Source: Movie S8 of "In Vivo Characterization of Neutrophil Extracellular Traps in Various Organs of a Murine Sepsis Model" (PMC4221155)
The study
The authors use intravital multiphoton microscopy in living, anaesthetised mice to look for neutrophil extracellular traps (NETs: extracellular DNA carrying histones and granule proteins) after lipopolysaccharide (LPS) injection, and to see how they relate to leukocytes, platelets and vessel walls.

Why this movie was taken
It is a close view inside a venule (probably of the exteriorised cecum; the organ is not stated for this movie) of an EGFP-transgenic mouse given LPS (20 mg/kg, intraperitoneal), usually imaged about 24 h later. Green is EGFP, expressed throughout the animal; the paper identifies large round green cells as leukocytes and the smaller green bodies as platelets. Red is an intravenously given NET stain: SYTOX Orange (DNA), or Alexa Fluor 594 anti-histone or anti-neutrophil elastase antibody; which one is not stated. SYTOX Orange can also stain nuclei of non-viable cells. Single merged panel; printed clock runs from about 8.6 to 20.8 s. Scale bar 10 µm.

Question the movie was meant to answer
What do the leukocytes look like, and where is the red material relative to leukocytes, platelets and the vessel wall over time?

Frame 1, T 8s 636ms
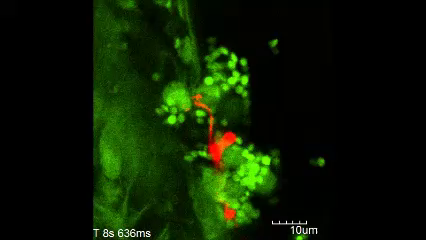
This is the inner face of a venule in a living septic mouse, where blood cells meet the endothelium. Normally most leukocytes and platelets flow past; LPS, acting through TLR4, is known to make endothelium and neutrophils adhesive, activate platelets and promote release of neutrophil chromatin as NETs. The movie asks where NET-stained material sits among these cells and whether it stays attached under flow.

The venule is already inflamed: several EGFP-positive leukocytes, about 8 µm across, lie along the wall with dense clusters of 2–3 µm platelets packed against them, while only a few platelets lie out in the otherwise dark lumen. Among the leukocytes, the NET stain marks a compact, lobed mass about 10 µm long and up to 8 µm wide, nearly the size of a whole leukocyte. It continues into a thin strand running roughly 12–15 µm to two leukocytes further along the wall. A second stained clump lies within the neighbouring aggregate, with faint, patchy stain between the two.

The strand fits extruded chromatin pulled out from its source, and probably tethers the cells it touches. The lobed mass is more ambiguous: it could be condensed NET or, if the stain is SYTOX Orange, the swollen nucleus of a dying cell. One frame cannot show whether the strand was released here or caught from upstream, nor whether the leukocytes are firmly arrested.

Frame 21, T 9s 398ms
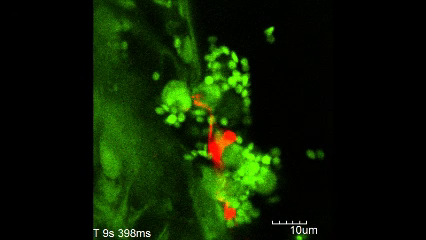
The aggregate is holding together while free platelets drift past it, so over this 0.8 s its leukocytes look firmly arrested rather than rolling. The leukocytes and most of the clustered platelets keep their places, and the NET-stained strand and both clumps keep their length and attachments, with no new release or breakage.

Two platelet pairs out in the lumen each creep a little over 3 µm the same way, at roughly 5–8 µm/s, but the movement does not last. In the final quarter second one pair almost stops while the other slips about 0.7 µm back, as if plasma flow is turning. That is far below the millimetre or more per second reported for red cells in rat mesenteric venules, even after LPS (PMC7807763). Blood here is probably almost stalled, perhaps by the aggregate itself, although loose tethering could also slow these platelets. The strand has therefore not been tested against strong shear. It runs from the lobed mass in the first drift direction, which fits chromatin drawn downstream from that mass but does not prove it.

One platelet now overlaps the strand, and others outline a rounded, dim body about 8 µm across, probably a weakly fluorescent leukocyte. Several platelets sharpened together, so a small focus shift explains this better than new adhesion.

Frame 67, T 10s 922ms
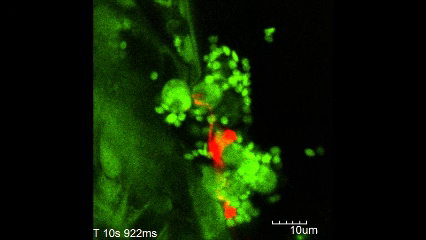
Plasma beside the aggregate has rocked back and then forward again, ending close to where it began. Both platelet pairs in the lumen slip about 1.2–1.4 µm backward by 9.9 s, hang almost still for a quarter second, then move forward again by a similar amount, so their net shift over 1.5 s is only about 0.2 and 1 µm. The upper pair also changes outline as if slowly turning. Two pairs far apart reverse together, so a shared movement of nearly stalled plasma explains this better than unseen tethers on each platelet. Pressure along this segment is probably nearly balanced, perhaps through obstruction by this aggregate or elsewhere in the vessel. Since the earlier drift was not sustained, it is weak evidence that the strand was drawn downstream.

The leukocytes, their platelet coats and both NET-stained clumps keep their arrangement, so the aggregate persists without any visible recruitment or detachment. The strand still joins the lobed mass to the two leukocytes. Its far end looks fainter, but nearby cells change sharpness too, so a focus shift explains this better than nuclease digestion or breakage. With so little flow, its persistence says little about its strength.

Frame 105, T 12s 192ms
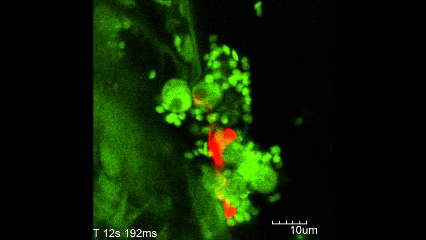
Blood in the lumen is moving forward again, in a brief surge far larger than the earlier rocking. Both free platelet pairs start slowly, advance together along the vessel by about 8–10 µm, peaking somewhere above 10 µm/s, then slow again. Their parallel start and stop points to a shared change in plasma flow, so the near-stall was a pause, not lasting stasis. Breathing, gut movement or intermittent blockage could drive such pulses, but this is a guess, and the flow is still very slow for a venule.

The aggregate does not follow. Its leukocytes and platelet coats stay put while neighbouring platelets pass, which supports firm adhesion. The NET-stained clumps also hold their places, and the strand does not stream or swing, so it is anchored well enough for this weak flow. Its upper stretch looks thinner and fainter, but neither end recoils, so a focus change is likelier than breakage.

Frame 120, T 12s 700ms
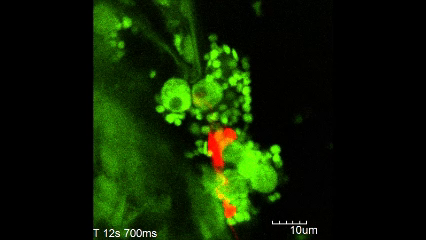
Plasma flow has paused again: over 0.5 s the free platelet pairs in the lumen shift by less than about 1 µm and dim together. That supports a pulsatile circulation and leaves the aggregate almost unloaded, with its leukocytes and platelet coats still in place.

As the sampled depth shifts, the NET-stained material proves to be one connected structure. Between the lobed mass and the lower clump, where stain had been patchy, a zigzag strand about 8 µm long now runs almost unbroken across the cells. Beyond the lower clump a thin filament becomes clearer, running along the wall out of view. Together with the fading strand over the upper leukocytes, the stained material reaches roughly 40 µm along the aggregate, in both directions from the lobed mass. A network anchored at several points fits this better than a strand drawn downstream by drift, and material this extended is hard to explain as one dying nucleus alone, though its origin remains unseen.

Small platelets also come into view across the rounded, dim body. They fill in without any visible arrival from the lumen, so they were probably already part of a three-dimensional coat, not newly recruited. The upper strand's fading is gradual and without recoil, again arguing against breakage.

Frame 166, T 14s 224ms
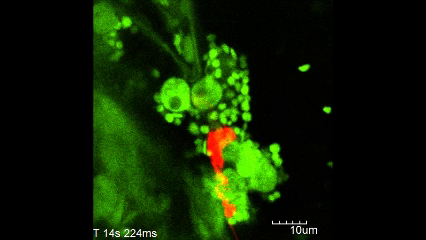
Flow in the venule has restarted, in a stronger pulse than the last. The lumen stays almost still for the first quarter second, then the faint platelet there moves on and newly arriving platelets follow the same way. One covers about 17 µm in 0.75 s, speeding up from roughly 16 to 25 µm/s, and has not slowed by the end. This supports stop-and-go plasma flow and argues that the lumen beside the aggregate is not fully blocked, though flow remains slow for a venule.

The aggregate withstands this pulse: its leukocytes, platelet coats and NET-stained clumps shift by no more than about half a micrometre. The passing platelets stay several micrometres away, so their failure to stick says little about the aggregate's adhesiveness.

Beneath the upper leukocytes, a ring of platelets sharpens in place while the overlying strand fades further, fitting continued focus drift through a layered coat. The filament beyond the lower clump keeps its line, so NET-stained material remains anchored near the wall.

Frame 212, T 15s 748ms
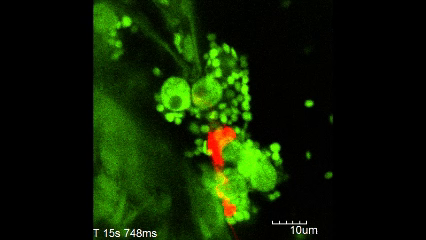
Plasma flow in the venule has run through another surge and stall, so the last pulse was transient too. Free platelets on separate paths through the lumen keep moving together at roughly 15–20 µm/s for about 0.75 s. They then slow to under 10, almost stop near 15.4 s, and begin creeping the same way again at about 4–5 µm/s. Their shared timing and steady spacing fit bulk flow, not platelets caught one by one. The last two stalls lie about 3 s apart, far slower than a mouse heartbeat; gut contraction or slow breathing are possible drivers.

The leukocytes, their platelet coats and the NET-stained clumps stay anchored, and no passing platelet joins them. As flow resumes, the ring of platelets beneath the upper leukocytes loses its outline, while others sharpen beside the lobed mass and the surrounding tissue changes texture. This is a depth shift, not remodelling; its timing hints that tissue motion may help drive the pulses. The lower filament persists.

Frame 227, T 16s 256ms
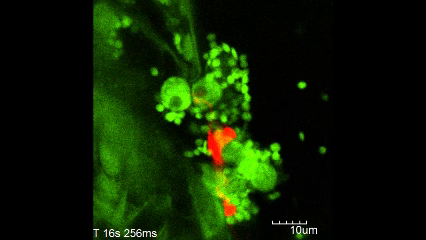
Plasma flow is building into another pulse. Free platelets that were creeping at 4–5 µm/s now travel at about 10 µm/s for the first quarter second and about 13 µm/s for the second. Two nearer the aggregate cover almost 6 µm, while two farther into the lumen cover about 6.5–7.5 µm. That gradient is what slow laminar flow would produce, with drag from the wall and aggregate, and it supports bulk flow over individual tethering.

The anchored leukocytes and platelet coats do not follow. The NET-stained strand is again distinct between the lobed mass and the lower edge of the adjoining leukocyte, along the path where it had faded. It reappears in place while platelets in the upper cluster and the lower filament dim, so the focal plane has shifted back. This is the best evidence yet that the strand stayed intact, rather than being broken or digested, and it argues against new release. How it attaches to that leukocyte remains unresolved.

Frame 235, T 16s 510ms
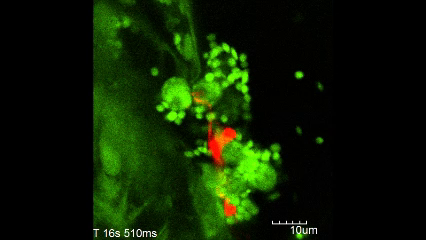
The venule's flow pulse has levelled off rather than built further: three free platelets travel about 3–3.5 µm in 0.25 s (roughly 12–14 µm/s), and a fourth, beside the protruding lower cluster, covers only about 2 µm. That lag fits drag near the aggregate, although its depth in the vessel is unknown.

The NET-stained strand holds its path through this flow and is now sharp along nearly its whole length. It rises straight from the lobed mass to a platelet that overlaps it, then bends across the lower side of the adjoining leukocyte to its border with the next one. A straight run ending in a bend suggests a fibre held at several points, probably by that platelet and the leukocyte surface, though overlap in one plane does not prove contact.

Platelets over the rounded dim body vanish in place, with none leaving into the lumen, and the dark patch in the outer leukocyte blurs. Both fit the continuing focus shift, not detachment or a cell response.

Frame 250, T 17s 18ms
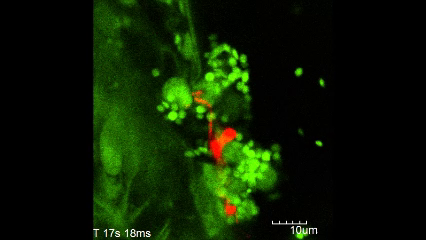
Plasma flow in the venule has stalled and then slipped briefly backward, as it did in the first seconds. During the first quarter second the free platelets still advance, but only about 0.7–1.4 µm. They then reverse by about 0.6–1.4 µm, while the lobed NET-stained mass stays fixed, so tissue movement does not explain it. The reversal is larger for the platelets imaged later in each scan, which fits one shared flow change. Pressure across this segment is probably close to balanced, so small swings can turn the flow. This stall comes about 1.4 s after the last, so my roughly 3 s spacing was not a stable rhythm.

The aggregate holds through the reversal, and the strand neither buckles nor swings. Its far end now resolves into two short arms at the border between the two leukocytes, suggesting a branched or looped fibre. The zigzag bridge between the clumps fades back to patches, and the filament along the wall is lost; beyond the lower clump only a fainter wisp shows, nearer the lumen. Platelets coating the outer leukocytes sharpen individually in place. All this fits a depth shift rather than recruitment, digestion or release.

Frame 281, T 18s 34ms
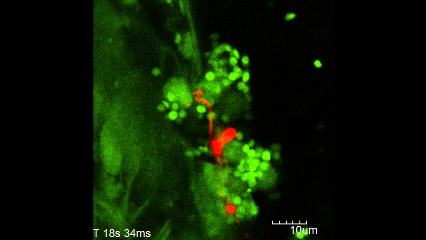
The small backward slips in the venule have grown into a full flow reversal, so its blood is plainly sloshing. Free platelets run back along the lumen at roughly 14–24 µm/s in the first quarter second, reach about 26 µm/s in the second and remain fast in the third. They then slow to about 4 µm/s, still going backward. Other platelets enter from the formerly downstream side, confirming bulk reversal. Probably tissue motion or changing pressure drives plasma through a segment with little steady pressure drop. The forward pulses alone therefore cannot establish sustained through-flow; a blockage elsewhere remains possible.

The aggregate holds against this opposite load. The NET-stained strand keeps its straight run, bend and two terminal arms, and neither clump shifts by more than about half a micrometre. A strand tethered at only one end should swing over; this one is probably held at several points, or sheltered from the flow by the cells around it.

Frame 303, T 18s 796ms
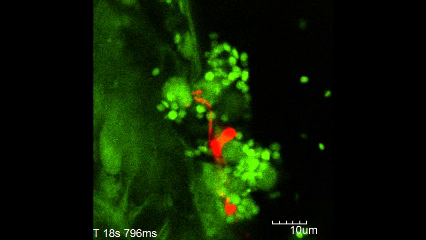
Flow in the venule has turned forward again, completing a back-and-forth cycle. Platelets that were creeping backward advance less than about 1 µm in the first quarter second. They then reach roughly 12–19 µm/s, and in the third quarter second four of them run at about 25–32 µm/s, the fastest flow so far. More platelets arrive from the upstream side, so the surge is bulk plasma flow. Their paths lean toward the wall beyond the protruding lower cluster, probably because streamlines deflected by the aggregate spread back behind it.

The aggregate has now withstood load in both directions within about two seconds. The leukocytes, platelet coats and both NET-stained clumps shift by less than about half a micrometre. The strand keeps its straight run, bend and arms, strengthening the case for several attachments, although shelter by cells remains possible.

Between the two clumps, faint NET stain starts to return along the path of the zigzag bridge seen earlier. That fits a depth shift back toward it rather than new release.

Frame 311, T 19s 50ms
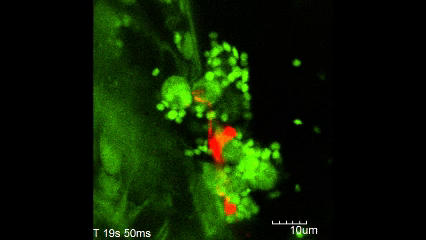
Plasma flow in the venule is past its peak but still running forward. Matched by their shared direction, four free platelets advance about 4.5–5.5 µm in 0.25 s, or roughly 17–21 µm/s, below the 25–32 µm/s reached just before. One beside the lower cluster covers only about 2.5 µm, again fitting drag near the aggregate. Their brightness changes as they move, so these pairings are tentative.

The aggregate stays anchored, with both NET-stained clumps in place. Platelets become clearer as a row along the lumen side of the dim rounded body. None is seen arriving from the lumen, so they probably already coated this cell, supporting a platelet-wrapped leukocyte. The outermost leukocyte also gains a crisp outline and stain between the clumps strengthens, while the strand's bend and terminal arms fade along an unchanged path. Depth shift explains these changes together better than recruitment, cell activation or NET digestion. Forward flow now accompanies a shift opposite to the one during the pulse near 16 s, so depth and flow direction are not simply tied.

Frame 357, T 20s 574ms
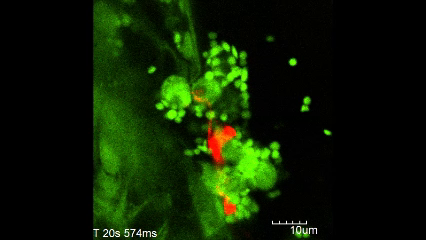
Plasma flow in the venule dips, then rebuilds without stalling or reversing. Free platelets slow to about 11 µm/s, then speed up over roughly 0.75 s. By the end the platelet nearest the aggregate levels off near 20 µm/s, while a pair farther into the lumen runs at about 25 µm/s, again a laminar gradient. One platelet travels about 25 µm forward in 1.5 s, so "sloshing" overstated the balance: this is forward-biased, pulsatile flow, with some outlet probably still open. The paired platelets keep their spacing and may form a small circulating aggregate.

The aggregate holds, recruiting no passing platelet. On its sheltered side, an isolated platelet creeps only about 1 µm, so it is either loosely held or in nearly stagnant plasma behind the leukocytes.

The NET-stained strand and clumps keep their layout, and stain between the clumps looks slightly more continuous, favouring one anchored network. Yet shear here is probably only a few per second, against hundreds in healthy venules, so its strength remains untested.

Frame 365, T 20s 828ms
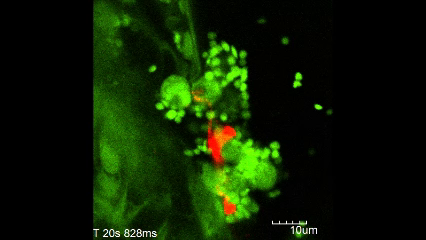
Plasma flow in the venule is still accelerating and is back at about the peak speed of the surge near 18.8 s. Four platelet paths, including the intact pair, cover about 5.7–7.9 µm in 0.25 s, or 22–31 µm/s, and another platelet arrives from upstream. The slowest passes nearest the upper cluster and the fastest lies farthest into the lumen, which fits laminar drag. However, the faster ones are also imaged later in each scan, when an accelerating flow would be faster, so my earlier gradients may partly reflect timing.

The leukocytes and their platelet coats stay anchored, while the sheltered isolated platelet creeps only about 0.4 µm. The NET-stained clumps, strand and terminal arms do not stretch or swing. Over 12 s, NET-stained material has therefore remained within a stable leukocyte–platelet aggregate beside the wall, consistent with a multiply anchored NET. Its origin, direct wall attachment and resistance to normal venular shear remain unresolved, as does whether the lobed mass is partly a dying cell's nucleus.

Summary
In this septic venule, leukocytes, platelets and NET-stained material form one stable aggregate beside the wall. Platelets wrap the leukocytes. The stained material is one connected structure: a strand with two short terminal arms, a lobed mass about 10 µm long, a zigzag bridge, a second clump and a thin filament, together spanning roughly 40 µm. This fits a multiply anchored NET, although nothing shows when or where it was released.

Free platelets report weak, pulsatile plasma flow. They creep forward, slip back about 1–2 µm by 9.9 s, surge and pause by 12.7 s, stall again near 15.4 s, reverse from about 17 s and run backward at up to about 26 µm/s. Forward flow returns by 18.5 s and peaks at 25–32 µm/s near 18.8 s and again at 20.8 s. Forward travel outweighs backward by roughly five to one. Throughout, the aggregate visibly neither recruits nor loses cells.

The upper strand faded around 12–16 s but lay along the same path at 8.6 and 18.8 s, so it had only left the focal plane. The zigzag bridge showed the opposite pattern, unbroken at 12.7–15.7 s and patchy before and after, because it lies at another depth. Between the matched planes at 8.6 and 18.8 s, aggregate and wall structures moved together by about 1.3 µm, which is tissue drift.

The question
The movie answers this partly. The leukocytes are rounded, about 8–10 µm across, stationary and platelet-coated; their type cannot be told. The stained material lies among them. The lobed mass cups a rounded, dim cell, and the strand crosses a platelet and bends over one leukocyte to its border with the next (8.6, 16.5 and 18.8 s). The zigzag bridge joins the lobed mass to the lower clump, which sits between platelets and the wall, and a filament continues along the wall (12.7–15.7 s). These positions persist through flow in both directions (17–20.8 s). Single optical planes show overlap, not contact, so wall attachment is unproven; in infected mouse liver, NETs are held to vessel walls partly by von Willebrand factor (PMC4389265). The unknown stain leaves a dying cell's nucleus possible for the lobed mass, though not for the whole network.

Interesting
1. Platelets outline a rounded, dim body beneath the upper cluster, clearest at 17–18.8 s. It may be a leukocyte that leaked its EGFP, perhaps after making a NET, or simply a weakly expressing or deeper cell; at 12.7–15.7 s platelets fill much of its outline, so it could also be a gap in the platelet coat. Low confidence. Z-stacks with a neutrophil marker and a membrane dye would test this.

2. The outermost leukocyte contains a round dark patch 3–4 µm across (12.7 and 16.3 s), and NET stain overlaps a similar patch in its neighbour. These could be vacuoles, perhaps holding ingested NET, or nuclei, with the strand merely lying above. The patches are clear, but ingestion is speculative. Nuclear and lysosomal labels in three dimensions would distinguish these.

3. Plasma flow reverses while focal depth also shifts, and similar planes recur about 8–10 s apart. Slow gut contraction might pump a partly obstructed venule, but depth change did not track flow velocity here, and another venule recording from this study also sweeps through depth within seconds, so refocusing or unrelated tissue motion is as likely. The reversal is well supported, its cause is not. Recording breathing, gut motion and plasma flow together, with and without an antispasmodic, would test it. DNase would test the NET's part in obstruction, though in liver it left most histones on the vessel wall (PMC4389265).

